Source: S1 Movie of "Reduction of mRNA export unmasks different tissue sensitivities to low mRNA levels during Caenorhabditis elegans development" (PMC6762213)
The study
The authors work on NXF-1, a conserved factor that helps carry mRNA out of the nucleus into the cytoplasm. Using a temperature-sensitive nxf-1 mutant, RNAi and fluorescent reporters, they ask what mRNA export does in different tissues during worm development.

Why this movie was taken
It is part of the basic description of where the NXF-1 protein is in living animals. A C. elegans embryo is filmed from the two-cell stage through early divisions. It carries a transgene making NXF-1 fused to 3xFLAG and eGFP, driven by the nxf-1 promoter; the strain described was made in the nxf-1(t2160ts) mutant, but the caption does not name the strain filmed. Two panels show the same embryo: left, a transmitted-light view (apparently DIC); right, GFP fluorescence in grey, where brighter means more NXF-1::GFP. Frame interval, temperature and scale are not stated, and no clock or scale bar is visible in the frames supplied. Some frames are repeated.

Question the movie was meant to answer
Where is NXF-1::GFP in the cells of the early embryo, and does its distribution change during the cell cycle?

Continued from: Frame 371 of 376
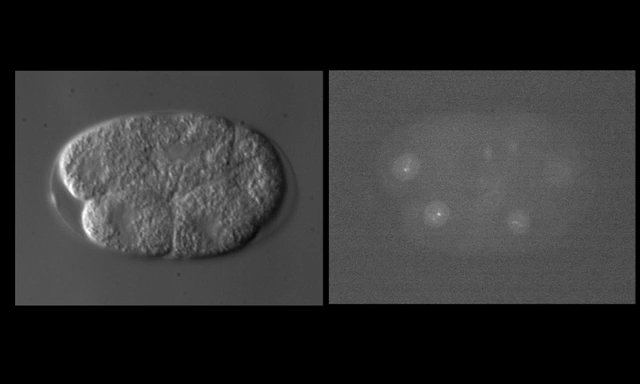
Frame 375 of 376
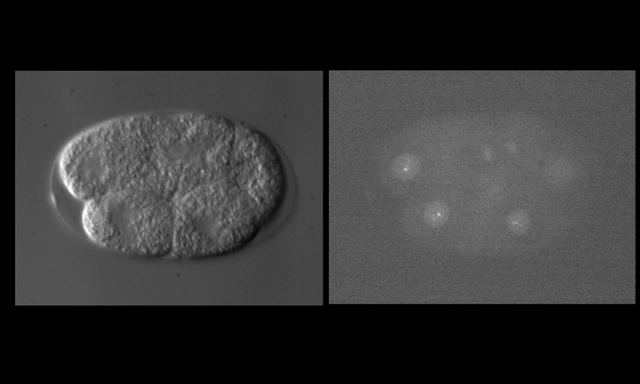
The system does not visibly advance here: the transmitted-light picture is unchanged and the one late step is a second fluorescence exposure of the same moment. It confirms what is already there. EMS keeps two small, faint NXF-1::GFP spots with no furrow between them, so it remains in late anaphase or telophase.

P2 still holds its nuclear pool: its disc stays nearly twice as bright as its cytoplasm even though the display brightens. It may be approaching mitosis, but the movie does not show it entering.

ABa's daughters keep round nuclei with a dominant focus, and ABp's visible daughter is a fuller disc with a short bright streak inside, consistent with the import seen before. The broad patch beside it stays faint, so its proposed sister is unconfirmed.

Across the movie, NXF-1::GFP is nuclear in interphase, disperses at mitosis and returns first in compact spots. These frames do not measure mRNA export itself.

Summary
In interphase, each blastomere keeps NXF-1::GFP concentrated in its nucleus, at first about three times the cytoplasmic level in both AB and P1, probably by import across an intact envelope. At mitosis the barrier fails and the protein spreads through the cell. AB loses its pool by frame 54, while P1's is half gone by about frame 81 and lost by 89. AB's separated chromosome sets regain signal by about frame 98 and P1's by about 132. By frame 141 the embryo has four cells: ABa, ABp, EMS and P2. Their nuclei swell and hold their pools through about frame 256. ABa and then ABp release theirs, both completely by frame 278. Both show compact recovery by frame 321. EMS's pool is half gone by frame 329 and lost by 338, two faint spots mark its chromosomes by 371, and P2 still holds its pool at the end. Widening of the recovering spots with rising total signal suggests import into rebuilding nuclei. The file shows only about 44 distinct moments, each held or blended over several frames, and the interval is unstated, so frame numbers give order rather than duration.

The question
NXF-1::GFP is mainly nuclear in interphase, in an even pool with a few foci, over faint cytoplasmic signal (frames 1, 148). Its distribution does change with the cell cycle: it disperses when the nuclear barrier is lost and returns to separated chromosome sets during mitotic exit. Frames 54 and 278 show the dispersal best, because undispersed neighbours rule out a field-wide imaging change; frames 98–148 and 321–375 show recovery. Display brightness varies from picture to picture, so only comparisons with neighbouring cytoplasm or cells are safe. The movie answers the main question clearly. It only partly resolves finer location: no enrichment at the nuclear rim is resolved, chromatin is unmarked, and early binding cannot be separated from import. It does not measure export.

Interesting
1. Nuclear foci return in young nuclei and fade before barrier loss in AB, P1, ABa, ABp and EMS. I am fairly confident of the pattern, though focus contributes, but not of their identity. True nucleoli normally form only at about six to eight cells, although nucleolar proteins make small dots earlier [PMC3388055]. A preprint describes RNA polymerase II foci at the 5S rDNA–SL1 cluster that likewise form in S phase, diminish in prophase and return after division [PMC12803116]. Z-stacks with fibrillarin, polymerase, histone and nascent-RNA markers would test it.

2. P2's nuclear signal stays fainter than those of its somatic neighbours. The germline cell could import or inherit less NXF-1, or simply lie deeper. P1's nucleus also looked fainter than AB's at first, yet exceeded its own dimmer cytoplasm by as much, so depth or total protein may matter more than import. My confidence is low to moderate. Whole-nucleus volume measurements, with a control nuclear import reporter and *pie-1* RNAi, would help separate these.

3. NXF-1::GFP leaves the nucleus while the yolk-free area remains, and returns before AB's furrow is visible. P1, ABa and EMS each pass through a half-dimmed stage, and AB and ABp probably through a milder one, so the barrier may become leaky before it fails. In the one-cell embryo, pore disassembly is stepwise and needs PLK-1 for permeabilization [PMC10355831]. I am confident of the order but unsure of the mechanism, and recovery may start on chromatin. Imaging with histone, lamin and nucleoporin markers, plus photobleaching, would test it.

